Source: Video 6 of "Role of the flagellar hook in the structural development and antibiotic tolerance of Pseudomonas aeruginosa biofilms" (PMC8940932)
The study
The authors delete flgE, the gene for the flagellar hook protein, in Pseudomonas aeruginosa MPAO1. They compare the mutant with the wild type for swimming, growth, adhesion, biofilm formation and response to antibiotics.

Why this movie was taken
It looks at surface movement (twitching) of the ΔflgE mutant on glass; a companion movie shows the wild type. It is a single grey-scale panel with no fluorescent marker; bacteria are small dark rods on a grey background at the start. The paper's flow-chamber work used M9 medium, room temperature and bright field with 10× and 40× air objectives, but it does not state that this movie used the same set-up. No antibiotic is mentioned for it. The printed clock runs from 0.0 to 34.7 hours. Scale bar 10 µm. The last usable frame is almost black, possibly a video-encoding fault rather than biology.

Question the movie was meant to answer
Do ΔflgE cells on glass move along the surface, and how are they distributed over time?

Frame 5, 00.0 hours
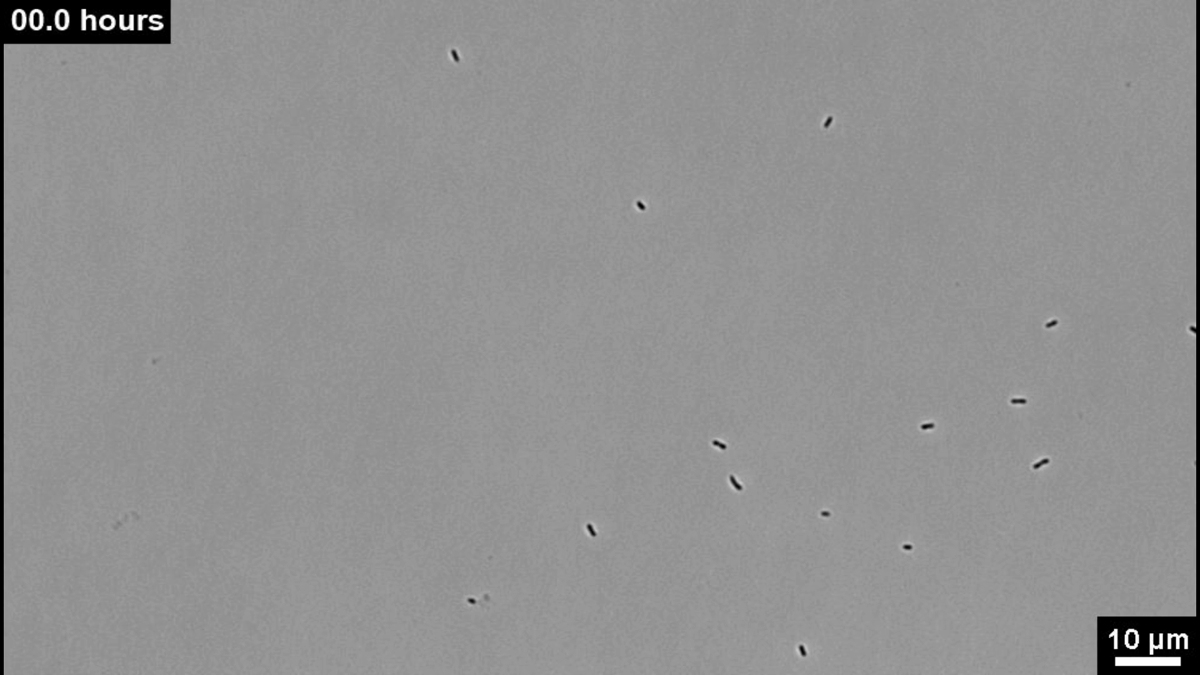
These are Pseudomonas aeruginosa cells that cannot build a working flagellum. The hook, a polymer of FlgE, normally couples the rotary motor in the envelope to the external filament. Without it the filament cannot be assembled outside the cell, so ΔflgE cells should be unable to swim. Their type IV pilus genes were not targeted. In P. aeruginosa generally, these polar fibres extend by PilB-driven polymerisation, grip the surface and retract through PilT, dragging the cell in the jerky movement called twitching. The movie therefore asks whether pili alone let hookless cells travel over glass, and whether their descendants spread out or pile up where the founders landed.

At time zero the population is at the founder stage: about fifteen cells, mostly single and well separated, with no microcolony or visible matrix. Most are rods roughly 2 µm long lying flat. A few look shorter, and may be newborn or partly tilted off the glass. One longer cell narrows at its middle, as expected of a rod preparing to divide, so at least some founders are probably growing. Their sharp outlines fit cells held at the surface, but one frame cannot separate firm attachment from a brief pause, nor show twitching. The founders are unevenly scattered, probably reflecting chance landing, since a non-swimmer reaches glass by sedimentation, diffusion or flow.

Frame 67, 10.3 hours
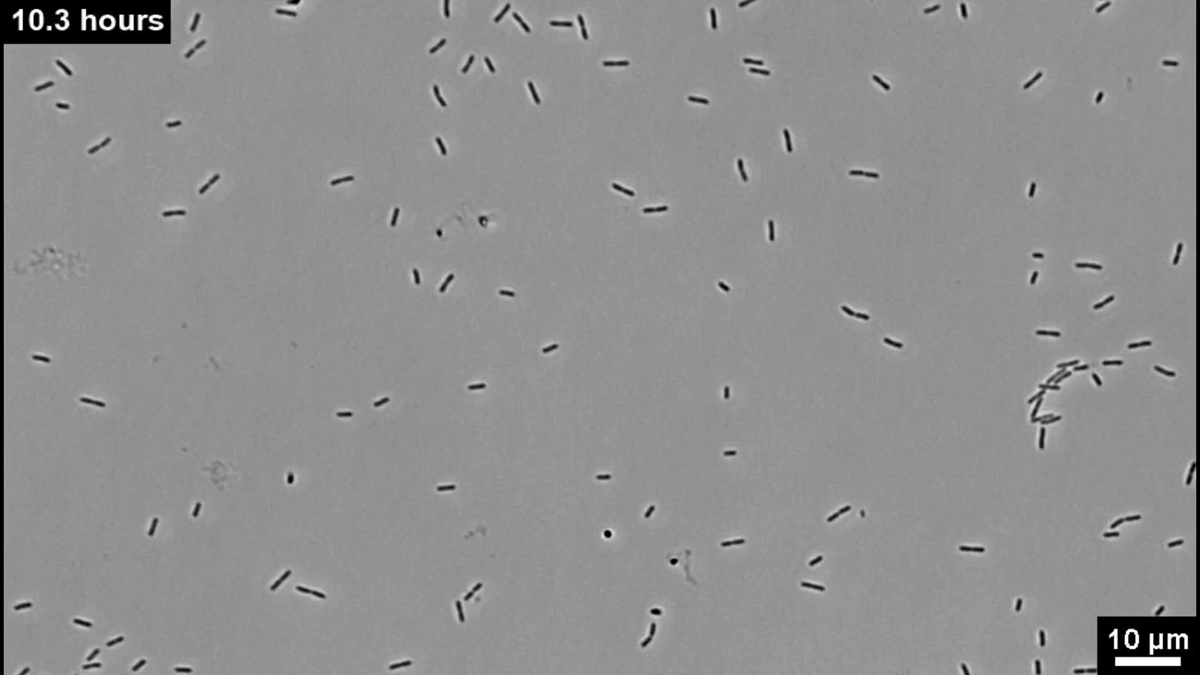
The hookless cells are growing, dividing and spreading over the glass. Founders already lengthen and divide from about 1 hour, but others leave the view, so the count only creeps to about twenty by 3.5 hours. It then doubles about every 2.2 hours, to roughly 110 at 10.3 hours. Individual rods also grow faster after about 4 hours (length doubling near 1.7 hours), many reach 3 µm or more, and arrivals from outside the view probably add to the count.

Most daughters do not stay in compact colonies. In the first 4 hours isolated cells typically shift about 0.2 µm per ten minutes. By 4 to 7 hours a third shift more than 1 µm, mostly along their own long axis and without a shared direction. That fits pull from polar type IV pili better than flow, although single pilus steps take seconds and are not resolved, and brief detachment could contribute. Near 4.5 hours one daughter covers about 4.5 µm per ten minutes, appearing first as a dark dot, probably standing on one pole, then as a flat rod. In P. aeruginosa a walking form of twitching is distinguished from crawling flat (PMC11868832).

One group instead becomes a curved raft, an end-to-end chain by 8.8 hours and side by side by 10.3, possibly held by pili or secreted polymer. Two very short founders stayed put without growing, one for about 7 hours and the other for 10, so they were probably dormant or damaged.

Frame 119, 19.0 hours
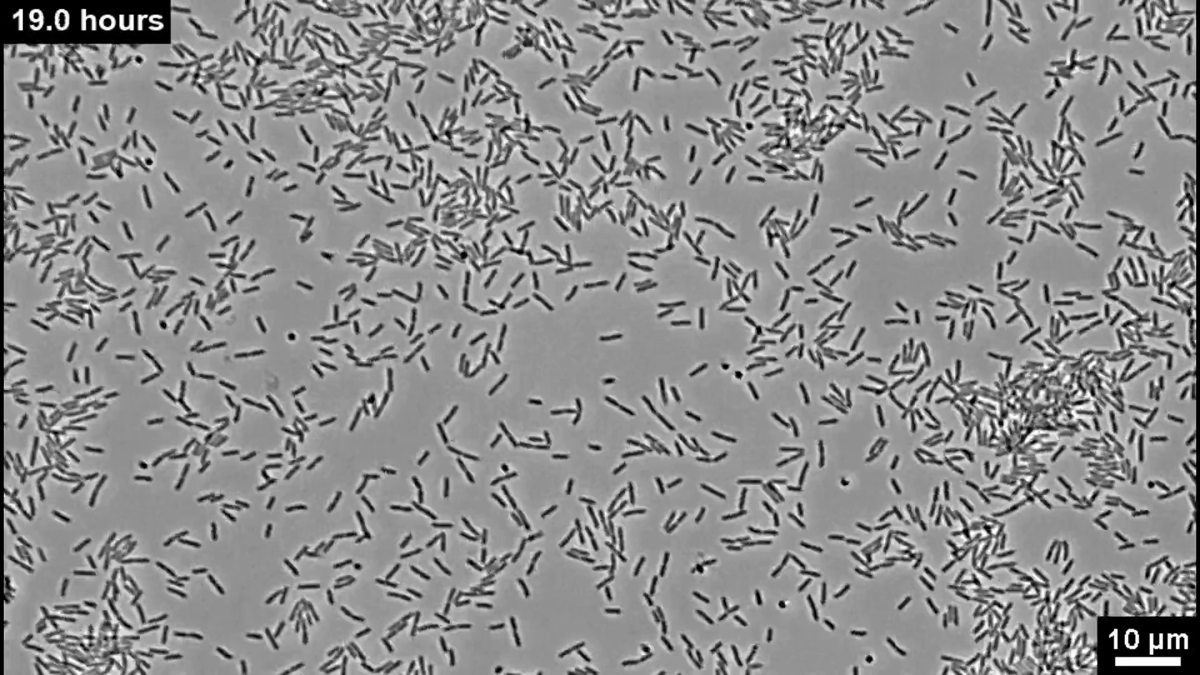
The hookless population moves from scattered settlement to building microcolonies, driven mainly by division. Between 10.3 and 11.8 hours numbers rise by only about a third, although individual rods keep lengthening at the same rate (doubling near 1.7 hours). Departures therefore probably remove about half of the gain. Growth on the glass then quickens: about 145 cells at 11.8 hours become roughly 220 at 13.2 and about 1,500 by 19.0, a doubling every 2.1 hours. Single rods lengthen with a doubling near 1.6 hours, so cells are still lost on balance, but fewer.

The raft stays in place, compacts by 11.8 hours and enlarges continuously. By 19.0 hours its core cells overlap, suggesting the first step from monolayer to multilayer. Other crowded patches also persist, and many cells lie in small parallel fans or angled chains, as expected when daughters remain near each other after division. Retention has recovered from the dip, perhaps through pili or Psl polysaccharide, neither of which is visible here.

Single cells still occupy the ground between clusters, and there most rods shift or reorient within ten minutes. A few stand out as round dark dots that are gone from their places ten minutes later, so they are probably rods briefly upright on one pole rather than dead cells. Twitching fits this restlessness, but drift and resettling remain possible.

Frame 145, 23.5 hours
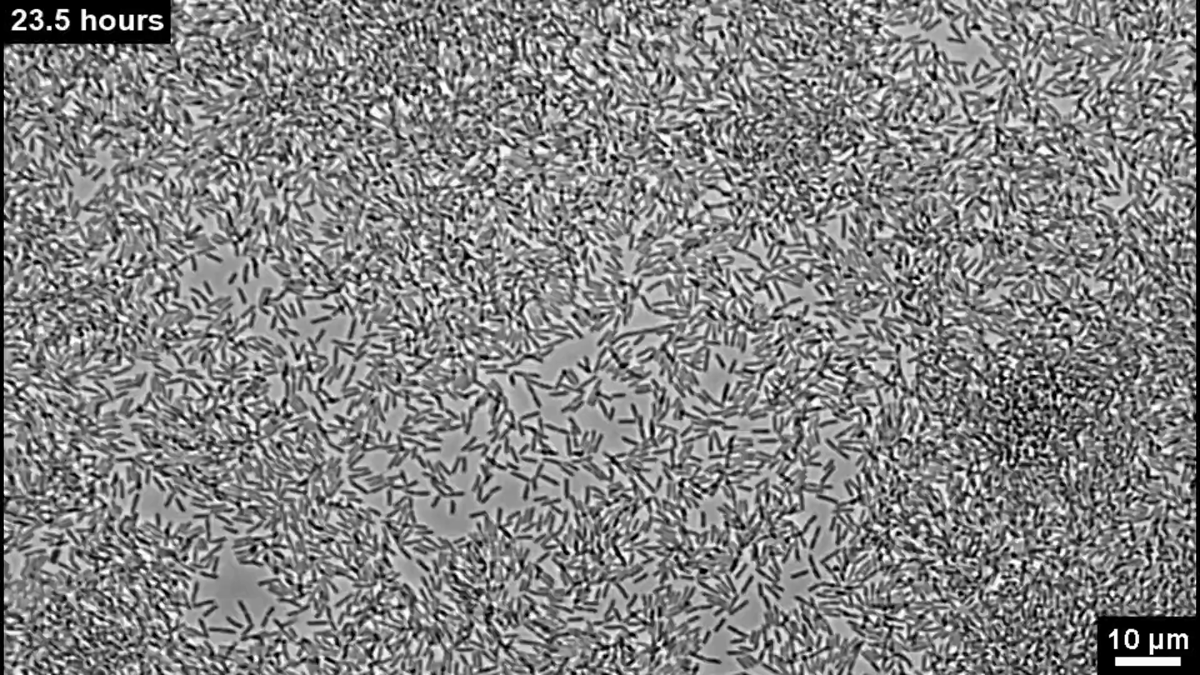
The hookless population is closing over the glass into a nearly continuous sheet while its oldest microcolony thickens. Bare glass shrinks from about a third of the field at 19.0 hours to one or two percent at 23.5. In the late-filling centre, where rods can still be separated longest, the area they cover rises about 2.5-fold. That is less than the earlier doubling every two hours would give, but overlap hides cells, so it is a minimum and does not show whether growth has slowed or nutrients have become limiting.

Formerly separate clusters enlarge and merge, first around the periphery and then inward, leaving a few gaps near the centre where rods remain sparse and flat. In the raft's core, rods seen side-on give way to densely packed dark dots by about 20.7 hours, strengthening the earlier reading of a multilayer. The dots could be upright cells seen end-on or overlapping layers. In other crowded bacterial colonies, growth pressure and surface adhesion tip central cells upright, and that probably operates here. A second cluster thickens similarly.

The remaining gaps keep changing outline as rods rearrange, so cells are not locked in place. Twitching could do this, but so could pushing by dividing neighbours.

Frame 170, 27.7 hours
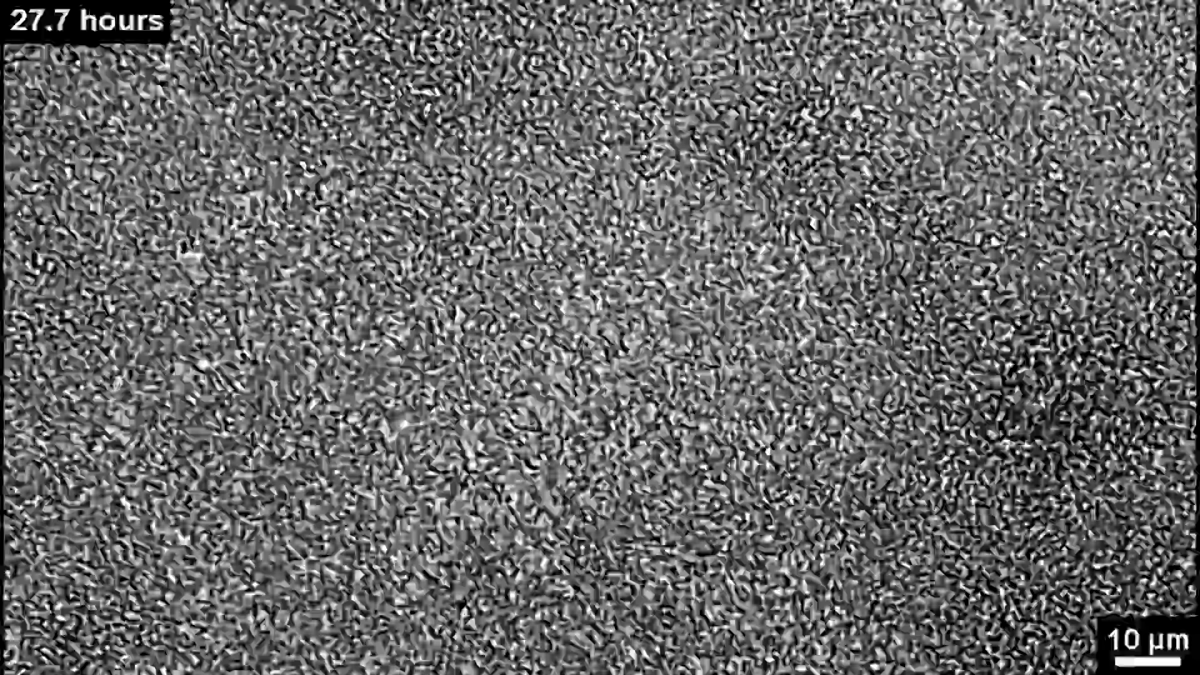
The hookless population finishes covering the glass and then grows mainly upward. The central clearings shrink as rods fill them from the edges and within, and most have closed by 25.6 hours; a small patch among the cells at lower left lasts until about 26.4. Because the gaps were a small share of the area, one doubling every two hours could fill them, so closure does not require twitching.

With little free surface left, new cells probably stack on or tilt between older ones. Separate rods give way to overlapping contrast nearly everywhere, and the layer transmits less light by 27.7 hours. The worm-like texture probably comes from overlap, defocus and compression, not filamentous cells. The original raft remains the darkest site, but its edge blurs as its surroundings thicken, so early retention still shapes the biofilm. Cell counts and individual movements can no longer be read, and matrix remains unseen.

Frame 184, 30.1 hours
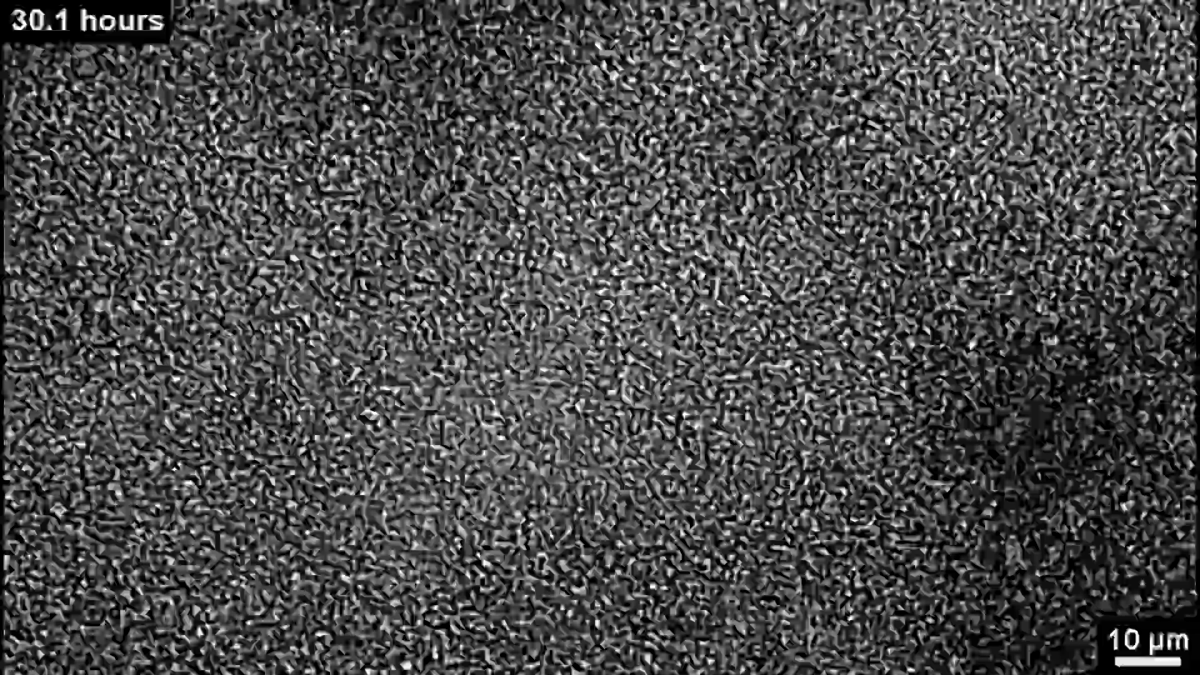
The hookless biofilm keeps thickening, and most unevenly where it is oldest. The layer passes less light throughout, about a tenth less by 28.6 hours and over a quarter less by 30.1, so the loss accelerates rather than starting late. Light through the original raft halves while the centre, the last ground to fill, loses only about a fifth. The raft's shade widens, and a second dense region along the upper edge also darkens. Retention near early clusters therefore still sets local biomass, and descendants have not evened it out by moving. Stacked cells and probably matrix scatter and absorb the light; defocus or secreted pigment could add to it. A dimming lamp is a weak explanation, because the brightest gaps between cells lose only about a tenth and a lamp would not broaden the raft's shadow.

No clearing or hollow opens in the raft, so there is no sign of large-scale dispersal. In thick P. aeruginosa biofilms oxygen often becomes limiting inside; that may be starting here, but darkness measures neither growth rate nor viability. Twitching can no longer be tested.

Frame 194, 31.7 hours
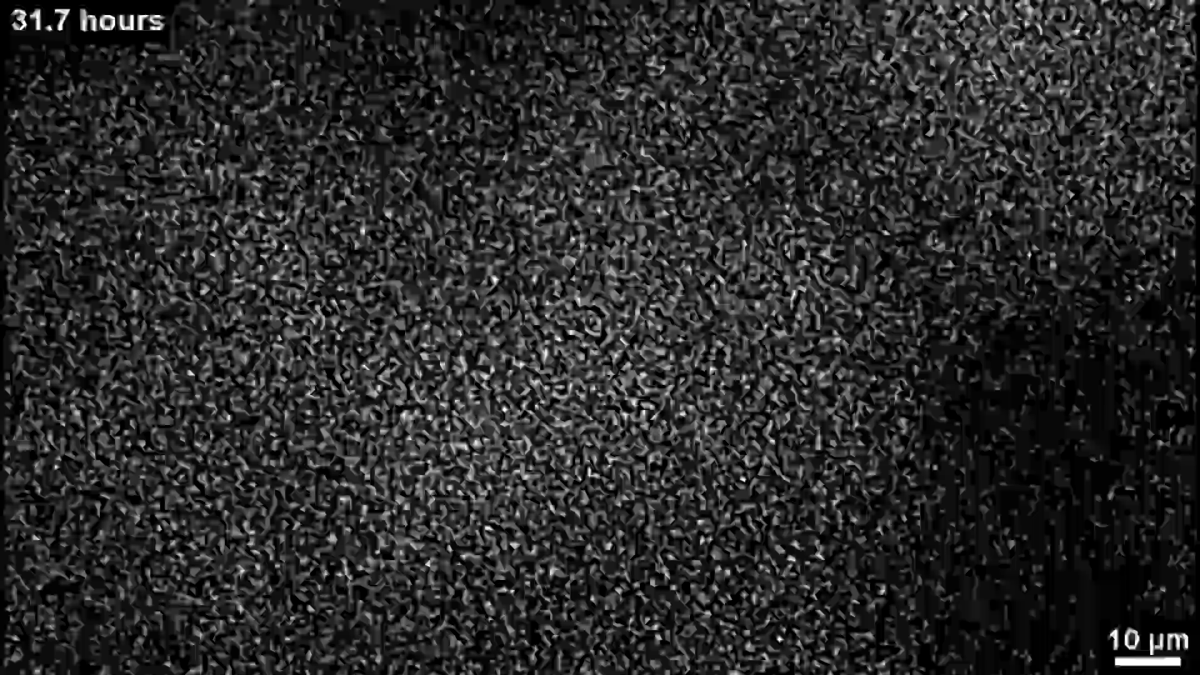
The hookless biofilm continues to build biomass and is now becoming nearly opaque where it is oldest. The layer dims continuously, by about a tenth by 30.6 hours and by over 40 percent by 31.7. The raft loses about two thirds of its remaining light, the centre about a third. Over the original raft cell texture is almost lost by 31.7 hours, and its dark zone has run together with the dense growth that had long been building beside it. The second dense region, along the upper edge, also darkens, as does the left side, while the centre and the upper right still pass the most light.

Growth probably explains much of this: each added layer of cells and matrix removes a fraction of the remaining light, so places that are already thick go dark first. The general dimming could also come from cells elsewhere in the light path, pigment or a weakening lamp, and compression erases faint detail in the raft. Loss of texture there is therefore not evidence of lysis. No clearing marks dispersal, and neither cell movement nor viability can be judged.

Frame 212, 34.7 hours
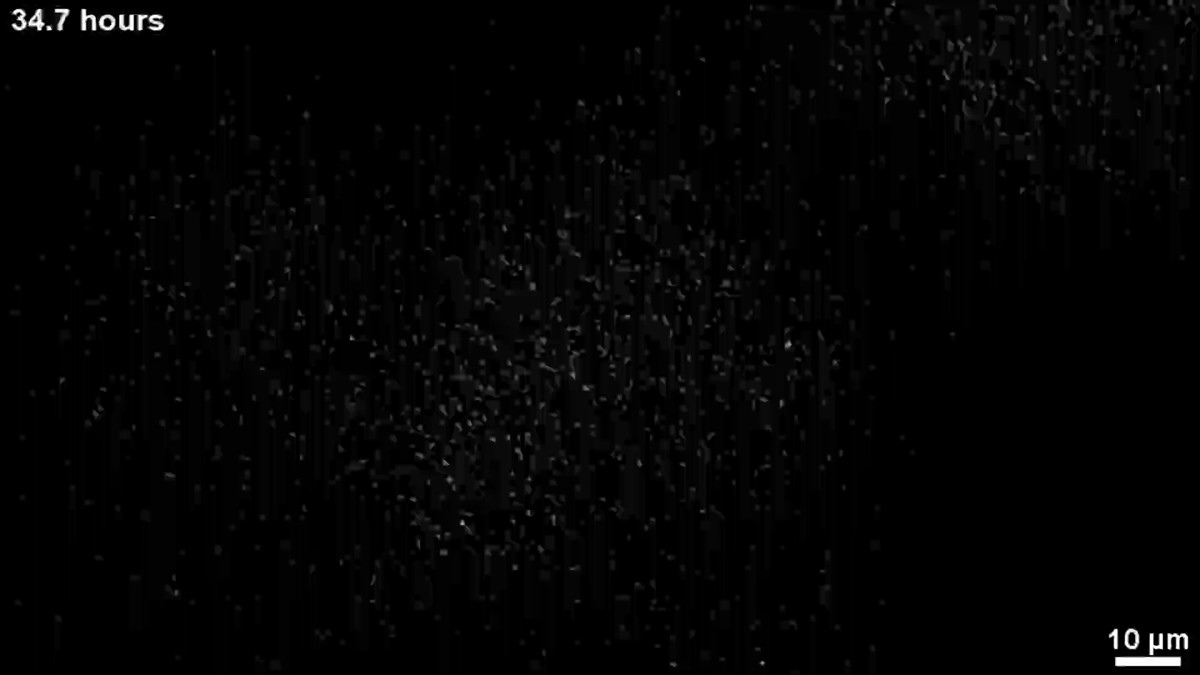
The hookless biofilm probably keeps thickening until it passes almost no light. The loss is steady rather than abrupt: the original raft is essentially black by about 32.7 hours, and its shadow then widens. The older growth along the upper edge follows, then the left side. By 34.7 hours only the centre, where glass was covered last, and the upper right still show scattered specks. This progression in the established order argues against a single faulty final frame, although a failing lamp, pigment or cells elsewhere in the light path could contribute, and compression removes the faintest detail. The specks are probably residual light passing between overlapping cells, not sparse survivors, and blackness shows neither death nor lysis.

No clearing signals dispersal. Overall, ΔflgE cells redistributed early and filled the glass without a flagellum, yet the raft's early retention stayed visible throughout. The early displacement of attached cells along their own long axis makes twitching likely, but single pilus steps were not resolved, and this interval cannot test it.

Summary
*P. aeruginosa* cells lacking the FlgE hook cannot assemble an external flagellar filament, but they still colonise glass. About fifteen scattered founders lengthen and divide from about 1 h, while others leave, so the count only reaches about twenty by 3.5 h. It then doubles about every 2.2 h to roughly 110 at 10.3 h, while one group forms a raft. From 10.3 to 11.8 h numbers rise by only a third although rods keep lengthening normally, probably because many depart. Doubling every 2.1 h then brings about 1,500 cells by 19.0 h, when single rods lie between growing microcolonies and the raft's core cells overlap. Clusters merge by 23.5 h and most gaps close by 25.6 h. New cells then probably stack upward, perhaps within matrix that this contrast cannot show. The layer already transmits less light at 23.5 h, loses more at an accelerating rate and passes almost none by 34.7 h, darkening first over the raft. Lamp, pigment or other cells in the light path may contribute. No clearing indicates dispersal, and the field stays black to the end of the recording at 39.7 h.

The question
Largely yes. The distribution is clear: scattered founders (0.0 h), dispersed cells with clusters (19.0 h), complete cover (27.7 h), then uneven thickening (30.1 h). Attached hookless cells do move along the glass. Between 4 and 7 h a third of isolated cells shift more than 1 µm in ten minutes, mostly along their own long axis and without a shared direction. Type IV pili are therefore the likely cause, but pilus-like steps are not resolved at ten-minute sampling, and brief detachment or pushing could contribute. After confluence individual movement cannot be read. In the wild-type companion movie isolated cells move in a similar way, also biased along the long axis, so the hook is not needed for this displacement.

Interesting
First, isolated round dark dots among flat rods are probably rods standing on one pole. At 4.5 h a daughter appears as such a dot between two views as a rod, and the dots at 19.0 h are gone from their places ten minutes later, which argues against debris or dead cells. Pili may hold them, as in walking twitching. Confidence is fairly high for posture and low for mechanism. Faster imaging and a ΔflgE ΔpilA mutant would test this.

Second, the mutant fills its field sooner than the wild type. From about 12 h single rods lengthen at the same rate in both (doubling near 1.6 h), but covered area doubles about every 2.1 h in the mutant and every 3 to 4 h in the wild type. Fewer net losses or more arrivals, rather than faster growth, would explain this. In strain PA14, other mutants that lack a complete flagellum (ΔflgK, ΔfliC) overproduce Pel and raise cyclic-di-GMP (PMC12288467); similar stickiness is a guess here. Confidence is moderate, with one field of each strain. Replicate fields, counts of arrivals and departures and a cyclic-di-GMP reporter would test it.

Third, the raft present by 10.3 h lies in the darkest zone once the biofilm thickens, together with the cluster beside it, so early retention may set later architecture. Confidence is fairly high for persistence and low for cause. Confocal thickness maps, lineage tracking and Psl staining across replicate fields would separate a head start from stronger adhesion.

